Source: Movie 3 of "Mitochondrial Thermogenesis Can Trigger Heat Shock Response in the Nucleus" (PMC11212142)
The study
The authors use cultured mammalian cells to ask whether heat made by mitochondria affects other parts of the cell. They treat cells with FCCP, a protonophore that lets protons into the mitochondrial matrix and uncouples respiration from ATP synthesis, and they follow heat shock factor 1 (HSF1), a heat-sensitive nuclear factor that regulates expression of heat shock proteins.

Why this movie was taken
It is one of several live recordings of the same reporter in different cell lines. The cells are MCF10A stably expressing HSF1-EGFP (green, shows where HSF1 is). Single panel, real-time confocal microscopy. Normal growth medium from 0 to 30 min, then FCCP-containing medium from 30 to 82 min; there is no washout. The FCCP dose is not stated for this movie (100 µM in the related experiments). 153 frames, on average about 32 s apart; the printed zero-based clock runs from 0 to 1:21:55. Scale bar 10 µm.

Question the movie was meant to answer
Does the amount or distribution of HSF1-EGFP in the cell differ between normal medium and FCCP medium, and if so, when and where?

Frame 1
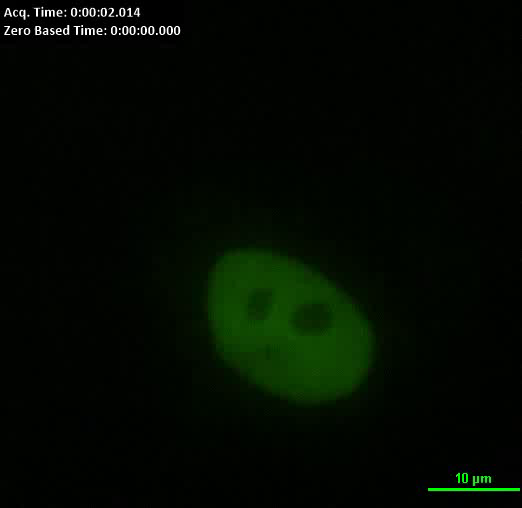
HSF1 in this unstressed MCF10A cell, a human mammary epithelial line, sits almost entirely in the nucleus and is spread evenly through the nucleoplasm. HSF1-EGFP fills a single oval nucleus about 20 µm long, and only a trace of signal surrounds it where the cytoplasm must be. Two nucleoli, and perhaps a smaller third, contain much less of it, so the reporter is largely kept out of these dense ribosome-building compartments. No bright foci are visible.

From other work, resting HSF1 is mostly monomeric and restrained by chaperones such as HSP70 and HSP90. When heat or misfolded protein occupies those chaperones, HSF1 forms trimers, binds heat shock elements and switches on chaperone genes. In human cells it also gathers on satellite III repeats as nuclear stress bodies, which would appear here as bright spots.

The mitochondria are unlabelled. Normally their proton gradient drives ATP synthesis; FCCP will let protons leak back, releasing that energy as heat. The experiment asks whether the nucleus senses this. ATP loss, acidification or protein damage could also engage HSF1, so a response alone would not prove warming. This frame, in normal medium, gives the baseline: diffuse nuclear HSF1, with no visible sign of stress-induced clustering.

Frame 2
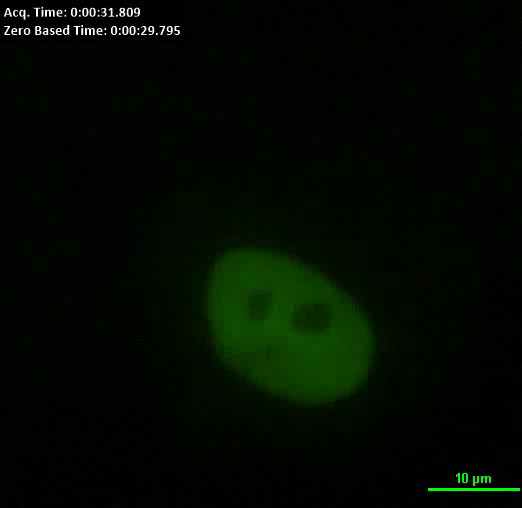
HSF1 stays in its resting arrangement over these 30 seconds in normal medium: it still fills the nucleoplasm evenly, remains sparse in the same two nucleoli and the small third dark spot, and forms no visible foci. The nucleus also keeps its size, outline and place, so the cell is neither moving nor swelling measurably on this timescale.

This steadiness does not mean the molecules are still. Small nuclear proteins and transcription factors generally cross a nucleus within seconds, so individual HSF1-EGFP molecules have probably mixed while their average distribution held constant. The third dark spot persists in the same place, which makes it more likely to be a real HSF1-poor structure, perhaps a small nucleolus, than noise. Half a minute is too short to reveal slow drift or bleaching; the rest of the pre-FCCP period must show how stable this baseline is.

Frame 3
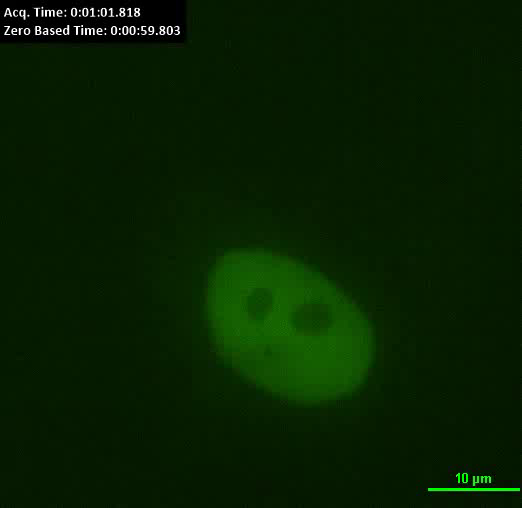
HSF1 probably has not changed in amount or place: it remains diffuse through the nucleoplasm, sparse in both nucleoli and the small third spot, and free of visible foci. The nucleus does look brighter than 30 seconds ago, but the nucleoli and the field far from the nucleus brighten too, so the rise most likely comes from detection or display rather than from HSF1.

The biology also argues against a real gain. New HSF1-EGFP would have to be translated and its fluorophore matured, which generally takes many minutes. Import could be faster, but the surrounding cytoplasm held only a trace of reporter to supply it, and that faint halo has not visibly emptied.

For the later FCCP comparison, this means raw brightness alone is a weak measure of HSF1 abundance here. Nuclear signal judged against cytoplasm and background, or the appearance of foci, will be more telling.

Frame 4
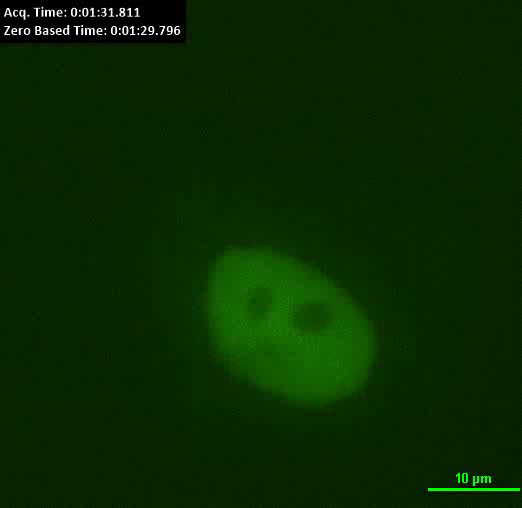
HSF1 keeps its resting pattern 90 seconds into normal medium: HSF1-EGFP still fills the nucleoplasm, is sparse in the two main nucleoli and forms no visible foci. Nothing here suggests that HSF1 has been activated. The whole field has brightened again, but the nucleoplasm stands no higher above the cell-free field than before, so this is no evidence for more HSF1.

The third HSF1-poor spot has become hard to see, and the two nucleoli look softer against the raised background. Their contrast with the nucleoplasm falls only slightly and the nuclear edge is about as sharp as 30 seconds ago, so neither nucleolar shrinkage nor a clear change of optical plane is shown; a brief loss of image quality would do. A structure around a micrometre across would be lost first. The third spot's identity therefore remains open. Small HSF1 foci, if they form later, could flicker in the same way, so they should persist over several frames before being read as stress bodies.

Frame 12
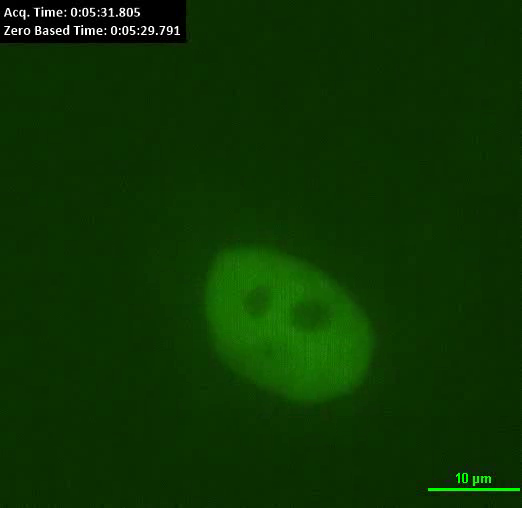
HSF1 remains in its resting state through another four minutes in normal medium. HSF1-EGFP stays diffuse in the nucleoplasm and sparse in the two nucleoli, with no lasting focus and no visible shift into the cytoplasm. The nucleus keeps its size and shape, so nothing suggests that the cell is stressed by imaging or swelling. The nucleus brightens slowly, but the cell-free background brightens with it, so the rise still cannot be read as HSF1 accumulating.

The small third HSF1-poor spot stays faintly visible at the same place between the nucleoli and the nuclear edge. That recurrence strengthens the case for a real structure, probably a small nucleolus or other dense compartment lying partly out of the optical plane, over noise. Stable nucleoli also fit with ongoing ribosome production, though this reporter does not measure it. The resting pattern is now steady for over five minutes, well before FCCP arrives at 30 minutes.

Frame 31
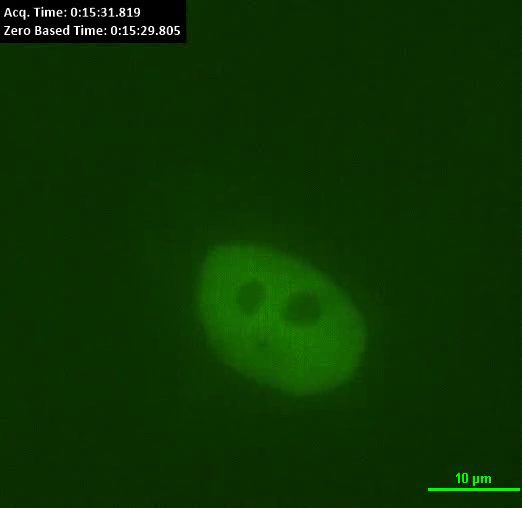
HSF1 stays in its resting state for ten more minutes in normal medium. HSF1-EGFP remains diffuse in the nucleoplasm, sparse in the nucleoli and without persistent foci, and the surrounding cytoplasm neither gains nor loses noticeable signal. The earlier brightening does not continue, and the nucleus shows no obvious fading. Repeated imaging therefore neither provokes visible clustering nor bleaches the reporter strongly, which makes this a useful control for the FCCP period.

The nucleus shifts gradually by about 1 µm, carrying both nucleoli and the small third HSF1-poor spot with it in nearly fixed arrangement. The cell may be creeping, with its cytoskeleton moving the nucleus, but stage drift would look the same without a neighbouring cell for reference. Because the third spot travels with the nucleus and recurs throughout, it is very probably a real nuclear structure, perhaps a small nucleolus, although a nucleolar marker would be needed to identify it.

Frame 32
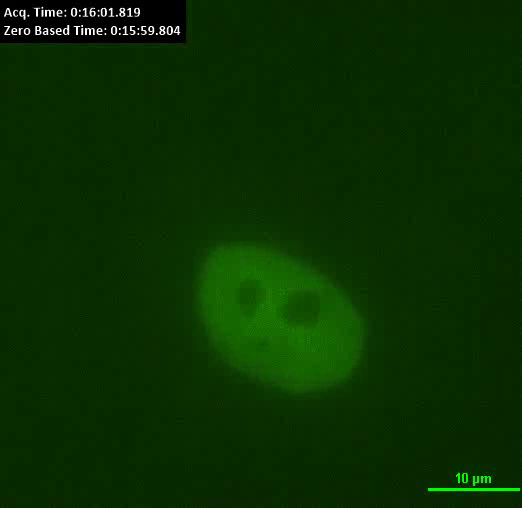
HSF1 does not visibly change over these 30 seconds in normal medium, about 14 minutes before FCCP. HSF1-EGFP is still diffuse in the nucleoplasm and sparse in both nucleoli and the small third spot, with no foci and no gain in the surrounding cytoplasm. The nucleus looks slightly dimmer, but the cell-free background dims with it, so this is not evidence that HSF1 is being exported, degraded or bleached.

The nucleolar borders look a little softer and more irregular, yet the nucleoli keep their places. Nucleoli behave like viscous droplets and can change shape slowly, but a difference this small is within the frame-to-frame variation in image sharpness. The baseline therefore includes small fluctuations in both brightness and apparent nucleolar shape, and an FCCP response would have to exceed these and persist to count as a change in HSF1.

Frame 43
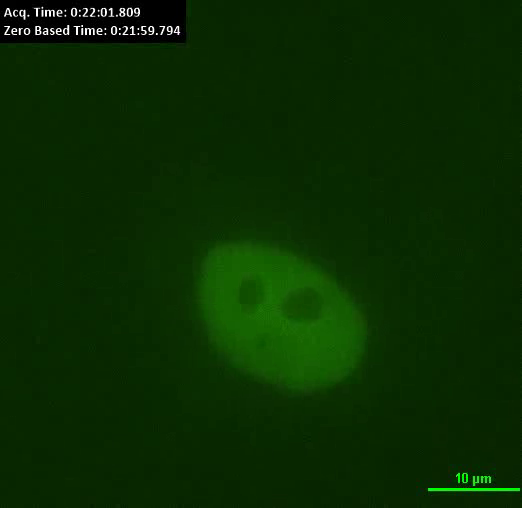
HSF1 stays in its resting arrangement for six more minutes in normal medium, now 22 minutes into the baseline and about eight before FCCP. HSF1-EGFP is still diffuse in the nucleoplasm and sparse in both nucleoli and the small third spot, with no foci and no gain in the cytoplasm. Brightness wavers only slightly, with no sustained fall, so any loss of reporter to bleaching or degradation is small or being balanced by new synthesis.

The nucleolar borders look smooth again, which supports reading their earlier irregularity as image variation rather than remodelling. The nucleus now barely moves, so the earlier shift of about 1 µm has not continued at a steady rate; this fits intermittent cell movement or a stage that has settled, and the movie cannot separate them.

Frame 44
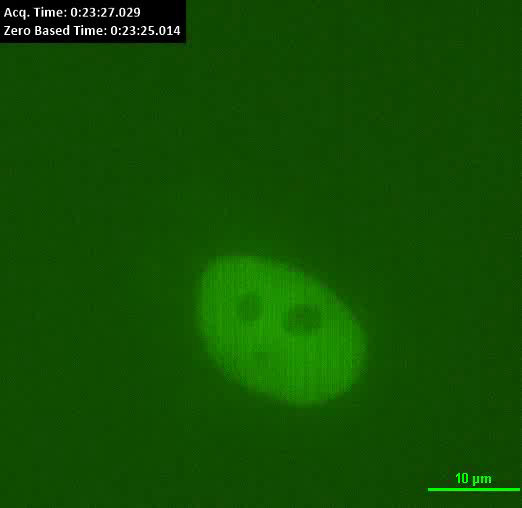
HSF1 shows no convincing change in amount or distribution over these 85 seconds, still in normal medium by the stated schedule. HSF1-EGFP remains diffuse in the nucleoplasm and sparse in the two nucleoli, with no distinct foci. The nucleus suddenly looks much brighter, but the cell-free field rises by a similar amount, so the extra signal is mostly added background rather than new or imported HSF1. The fine stripes across the nucleus are an image artefact, not clustering.

The nucleus moves about 1.5 µm, far faster than in the preceding minutes, yet keeps its size, shape and nucleolar arrangement. Cell migration or swelling would be unlikely to produce this. The regular 30-second timing also breaks here, so the dish or microscope was probably disturbed, perhaps by refocusing or handling of the medium. The small third spot is nearly lost, consistent with a changed optical plane. Later comparisons need a baseline taken after this jump.

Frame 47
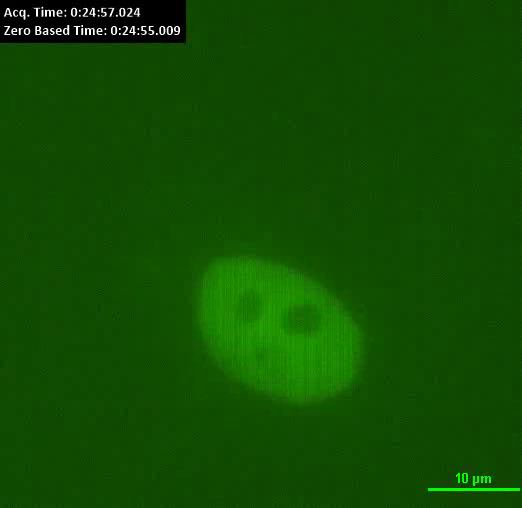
HSF1 keeps its resting distribution in normal medium after the disturbance. HSF1-EGFP is still diffuse in the nucleoplasm and sparse in the nucleoli, with no foci and no visible gain in the cytoplasm. Whatever jolted the dish or optics has not visibly activated HSF1 within 90 seconds, although other systems suggest that clustering can take longer.

The small third HSF1-poor spot, nearly lost after the jump, returns step by step at the same place relative to the two nucleoli, while the smaller nucleolus looks slightly taller and the far end of the nucleus draws in by a few tenths of a micrometre. A slow settling of the optical plane through the nucleus explains all three more simply than a compartment forming again and a nucleus shrinking. The spot's return also supports its being a real structure that had only left the plane. The raised background persists, so the comparison with FCCP should start from this new level, once focus has steadied.

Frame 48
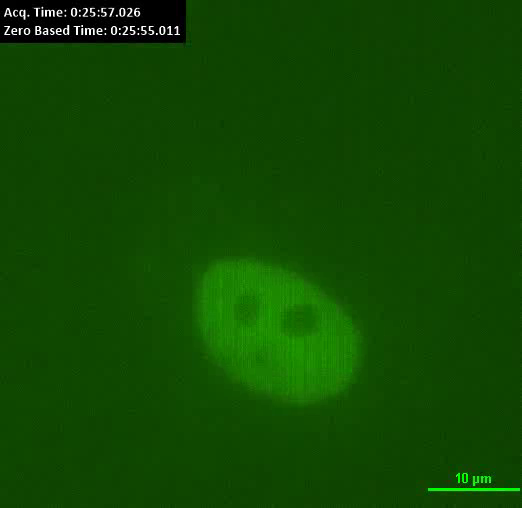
HSF1 does not visibly respond over this minute, still in normal medium about four minutes before FCCP. HSF1-EGFP remains diffuse in the nucleoplasm and sparse in both nucleoli, with no foci and no gain in the cytoplasm. The nucleus dims slightly, but the cell-free field dims too, so this does not indicate HSF1 loss. Two and a half minutes after the disturbance, the cell still shows no sign of stress-induced clustering.

The nucleus and its nucleoli shift together by only a few tenths of a micrometre, which slow cell movement or residual stage drift could equally produce. The small third HSF1-poor spot keeps its place but becomes fainter again, so my earlier picture of the optical plane settling steadily was too simple; focus is probably still wandering. A compartment slowly dissolving is less likely, given how often this spot has faded and returned.

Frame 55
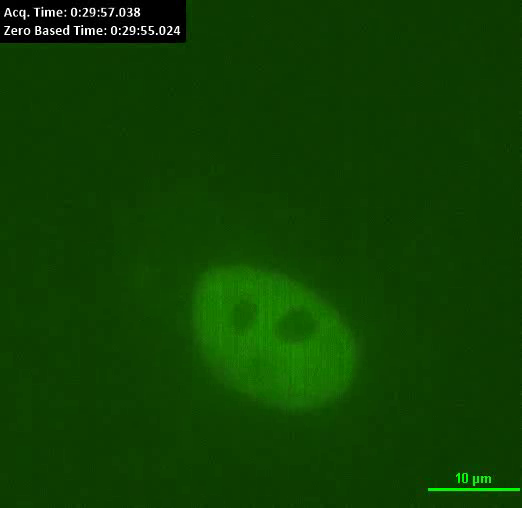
HSF1 ends the normal-medium period in its resting state: seconds before the scheduled FCCP switch, HSF1-EGFP is still diffuse in the nucleoplasm, sparse in the nucleoli and without distinct foci. More than six minutes after the disturbance, it has caused no visible clustering. The nucleoplasm loses about 8% of its excess over the cell-free field in these four minutes, faster than in the early baseline. Some HSF1 could be lost or bleached, but focus was disturbed not long before, so a changing optical plane is at least as likely. The comparison with FCCP must allow for this.

The cytoplasm beside the nucleus rises very slightly above the cell-free field near 28 to 29 minutes and then falls back, which out-of-focus nuclear light could produce as easily as HSF1 export. A faint diffuse patch also becomes visible about 5 µm outside the nucleus, beyond the smaller-nucleolus end. It could be a cytoplasmic body coming into focus or a cell-surface structure; because it appears before the switch, FCCP is not needed to explain it.

The nucleus shifts by roughly 0.7 to 0.8 µm, carrying its nucleoli along, through slow cell movement or stage drift.

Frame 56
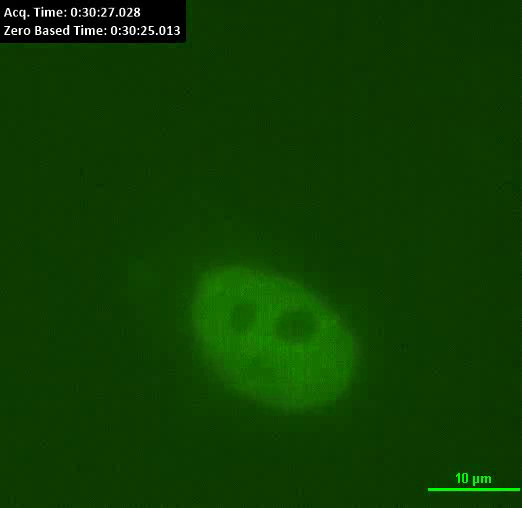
HSF1 shows no visible response in the first half minute of the scheduled FCCP period. HSF1-EGFP is still diffuse in the nucleoplasm and sparse in both nucleoli, with no foci and no gain in the faint cytoplasm. The nucleus dims slightly, but the cell-free field dims too, so HSF1 loss is not shown. The nucleus keeps its place and outline, so the medium change, if it has reached the cell, has not visibly swollen or displaced it.

In other cells, FCCP crosses membranes and collapses the mitochondrial proton gradient within seconds to a minute or so. Respiration would then speed up and release more of its energy as heat, while ATP synthase can run backwards and consume ATP. Depolarisation may therefore have begun here, but nothing in this movie reports it, and the drug's arrival time at the cell is unknown. HSF1 clustering usually takes minutes, so its absence this early does not argue against a response.

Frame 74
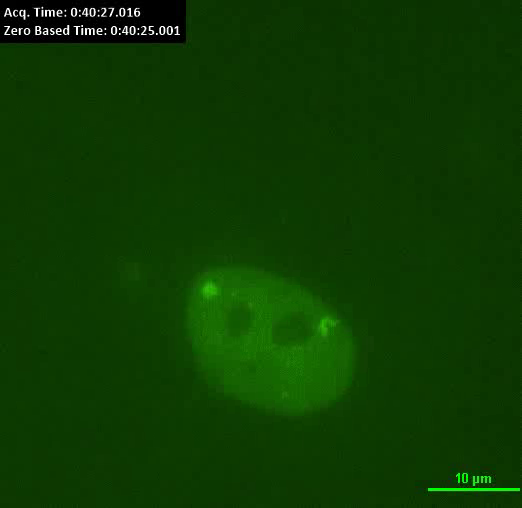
HSF1 now leaves its resting arrangement and gathers at specific nuclear sites, the first response to exceed the baseline fluctuations. A faint focus appears near the nuclear edge beyond the smaller nucleolus within about two minutes of the scheduled FCCP switch. A second follows by 3 to 3.5 minutes between the larger nucleolus and the nuclear edge. Both are clear by five minutes, then brighten steadily at similar rates and sharpen to about 1.5 µm across, the second hook-shaped. Fainter specks appear near the smaller nucleolus and the far nuclear end.

The foci hold their places relative to the nucleoli, as HSF1 bound to fixed chromatin would. They are probably nuclear stress bodies on satellite III DNA; two main sites would suit two copies of chromosome 9, the main HSF1 target in heat-shocked human cells (PMC9032817), though no DNA marker confirms this. Such speed favours recruitment of existing HSF1 over new synthesis. The nucleoplasm dims by about 10% relative to the cell-free field, while the nuclear total in this optical section stays nearly level, which fits redistribution. The nuclear outline also widens by about 7% in area, back to roughly its size before the disturbance at 23 minutes; this thins the signal too, and could be swelling or a changing optical plane. Mitochondrial heat could activate HSF1, but ATP loss, acidification or protein damage could too.

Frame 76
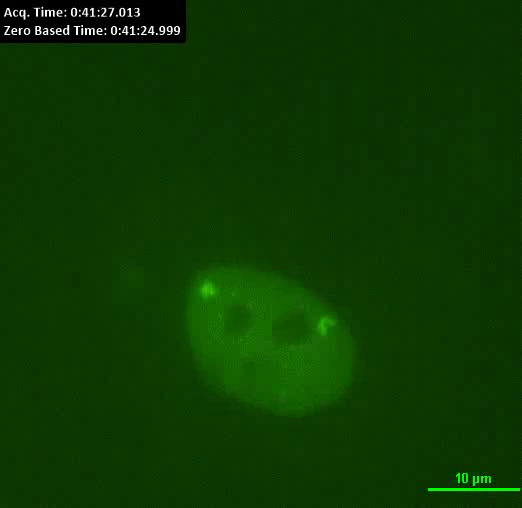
HSF1 holds on to its two main sites through this minute, 11 minutes after the scheduled FCCP switch, with no new large focus and no clear further brightening. Both foci keep their places relative to the nucleoli, within a few tenths of a micrometre, as expected for HSF1 anchored to chromatin rather than freely drifting aggregates. Recruitment may be slowing toward a balance between binding and release, but one minute is too short to call a plateau.

The hook-shaped focus loses some of its outer arm and looks more compact, which could be an extended stretch of chromatin folding or a slight change of optical plane. The speck at the far nuclear end has nearly vanished, while those near the smaller nucleolus remain faint. I would therefore not yet count the specks as stable HSF1 sites. The nucleoli remain HSF1-poor, and the cytoplasm shows no gain, so the response is still a redistribution within the nucleoplasm.

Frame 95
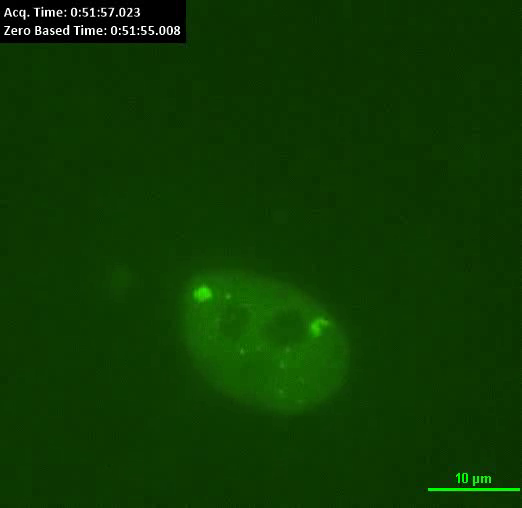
HSF1 recruitment slows and then resumes, and spreads to smaller sites, by almost 22 minutes after the scheduled FCCP switch. The two large foci barely grow for about four minutes, then brighten again from about 46 minutes. By the end the compact focus beyond the smaller nucleolus holds about 50% more signal and the hooked one about a third more. Both keep their places and nearly the same area, so HSF1 is packing more densely at existing sites. A rise in stress or arrival of more active HSF1 trimers could restart recruitment; neither is reported here.

Minor foci emerge in the same later phase: a speck near the far nuclear end is visible by about 46 minutes, and by 50 to 52 minutes several points dot the nucleoplasm. The one between the first large focus and the smaller nucleolus recurs and brightens, so I would now count it as a real HSF1 site. From other work, lower-affinity HSF1 sites on pericentric DNA of other chromosomes form in cells that overexpress HSF1 or are severely stressed (PMC9032817), and small condensates form at chaperone genes; either could explain these points, but no DNA marker identifies them.

The nucleoplasm falls slightly, consistent with redistribution. The nucleoli and third spot also lose contrast, so a focus shift may contribute, though it would not readily explain growth at so many separate sites.

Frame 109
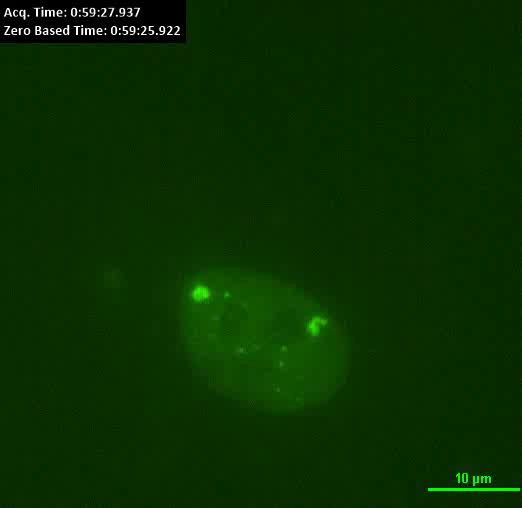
HSF1 is still being recruited through these seven and a half minutes, almost half an hour after the scheduled FCCP switch, with no sign of release. The compact focus beyond the smaller nucleolus gains more than a quarter in signal and the hooked one beside the larger nucleolus more than a third, while both keep about the same area, so HSF1 becomes denser at these sites. Over the same minutes the nucleoplasm drops by about a fifth relative to the cell-free field. Growth of the foci and loss of the diffuse pool together fit continued redistribution, with some contribution possible from fading or focus.

The nucleoli nearly lose their contrast because the nucleoplasm falls toward their level; their own signal hardly changes. General bleaching alone would be expected to dim both. A shift of plane, or some HSF1 entering the nucleoli, could also narrow the difference.

Most minor foci recur at the same places and brighten, so most are real, anchored HSF1 sites. A few faint points also appear around the smaller nucleolus, but they flicker too much to count.

In other cells, newly made chaperones eventually help HSF1 let go of DNA. Here FCCP is still present, so the stress, whether heat, ATP shortage or damaged protein, probably continues to outweigh that feedback.

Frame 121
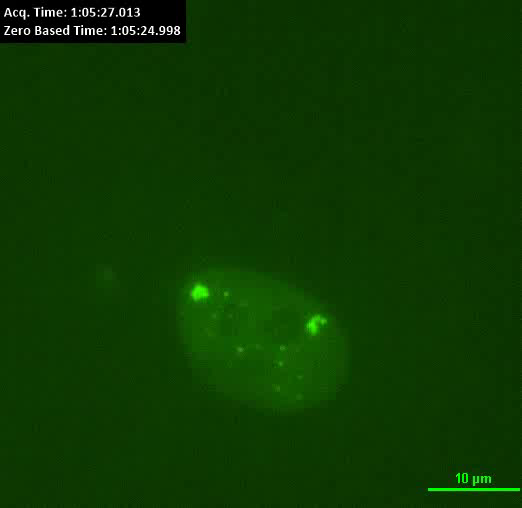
HSF1 recruitment to the large sites levels off, about 35 minutes after the scheduled FCCP switch: the compact focus gains only a few percent more and the hooked one is unchanged within image variation. The whole field brightens late in the interval, so raw brightness is not evidence of added HSF1. Relative to the cell-free field the nucleoplasm still falls by about 10%, so the diffuse pool is not yet steady, although fading and focus could contribute.

The focus beside the larger nucleolus has kept its hook for more than 20 minutes, and the other looks slightly more angular rather than rounder. A freely flowing droplet would tend to round up, so HSF1 is more likely following a chromatin scaffold, although a gel-like condensate would also hold its shape. A stable outline does not mean the molecules are fixed: in heat-shocked HeLa cells, bleached HSF1-EGFP recovers almost completely, more slowly than before stress (PMC3704536). Exchange here could be tested only by bleaching.

Most minor foci also persist. One faint point toward the far nuclear end recurs after about 62 minutes, so it may be a weakly occupied HSF1 site. Chaperone feedback has not visibly dissolved the foci.

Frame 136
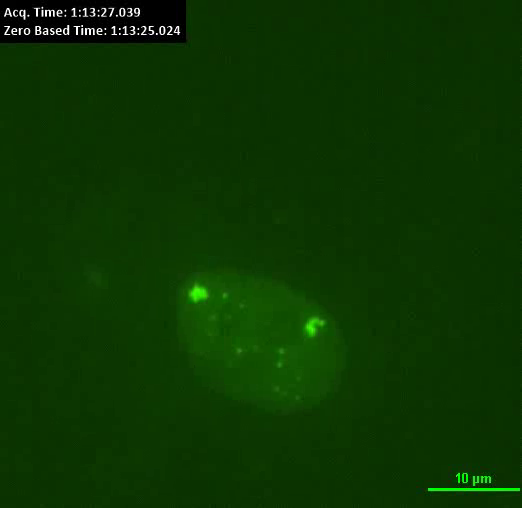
HSF1 holds its steady state for eight more minutes, now about 43 minutes after the scheduled FCCP switch. The compact focus beyond the smaller nucleolus and the hooked one beside the larger nucleolus keep their size, and the distance between them stays the same while both shift by a few tenths of a micrometre. They therefore move with the nucleus, as expected for HSF1 held on chromatin, and neither fuses nor rounds up.

Most minor sites also persist. One on the larger-nucleolus side of the smaller nucleolus, at most a diffuse patch before, becomes a recurring point from about 69 minutes, so HSF1 may still be filling weak sites, or this one may have come into focus.

The nucleoplasm dims with the cell-free field, so further loss of free HSF1 is unproven. The larger nucleolus nearly loses its contrast; a focus shift or a thinner surrounding HSF1 pool could explain this without nucleolar breakdown. With FCCP still present, no recovery is visible.

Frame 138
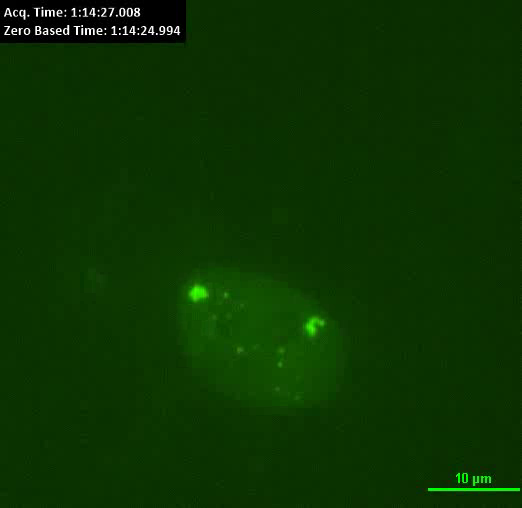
HSF1 shows no net recruitment or release over this minute, about 44 minutes after the scheduled FCCP switch. The compact focus and the hooked one keep their size and places, and most minor sites, including the late one on the larger-nucleolus side of the smaller nucleolus, remain where they were. The cytoplasm still shows no gain, so HSF1 stays inside the nucleus.

The compact focus looks smoother and less angular, and some of the faintest points near the far nuclear end fade or blur. A condensate relaxing toward a rounder shape, or HSF1 leaving weak sites first, would be interesting, but fine detail softens across the nucleus at the same time, so image sharpness explains both more simply. The hook beside the larger nucleolus keeps its shape, which also argues against a general rounding. I would therefore put little weight on the angular outline I noted at 65 minutes as evidence for a chromatin scaffold; the persistent hook is the stronger support.

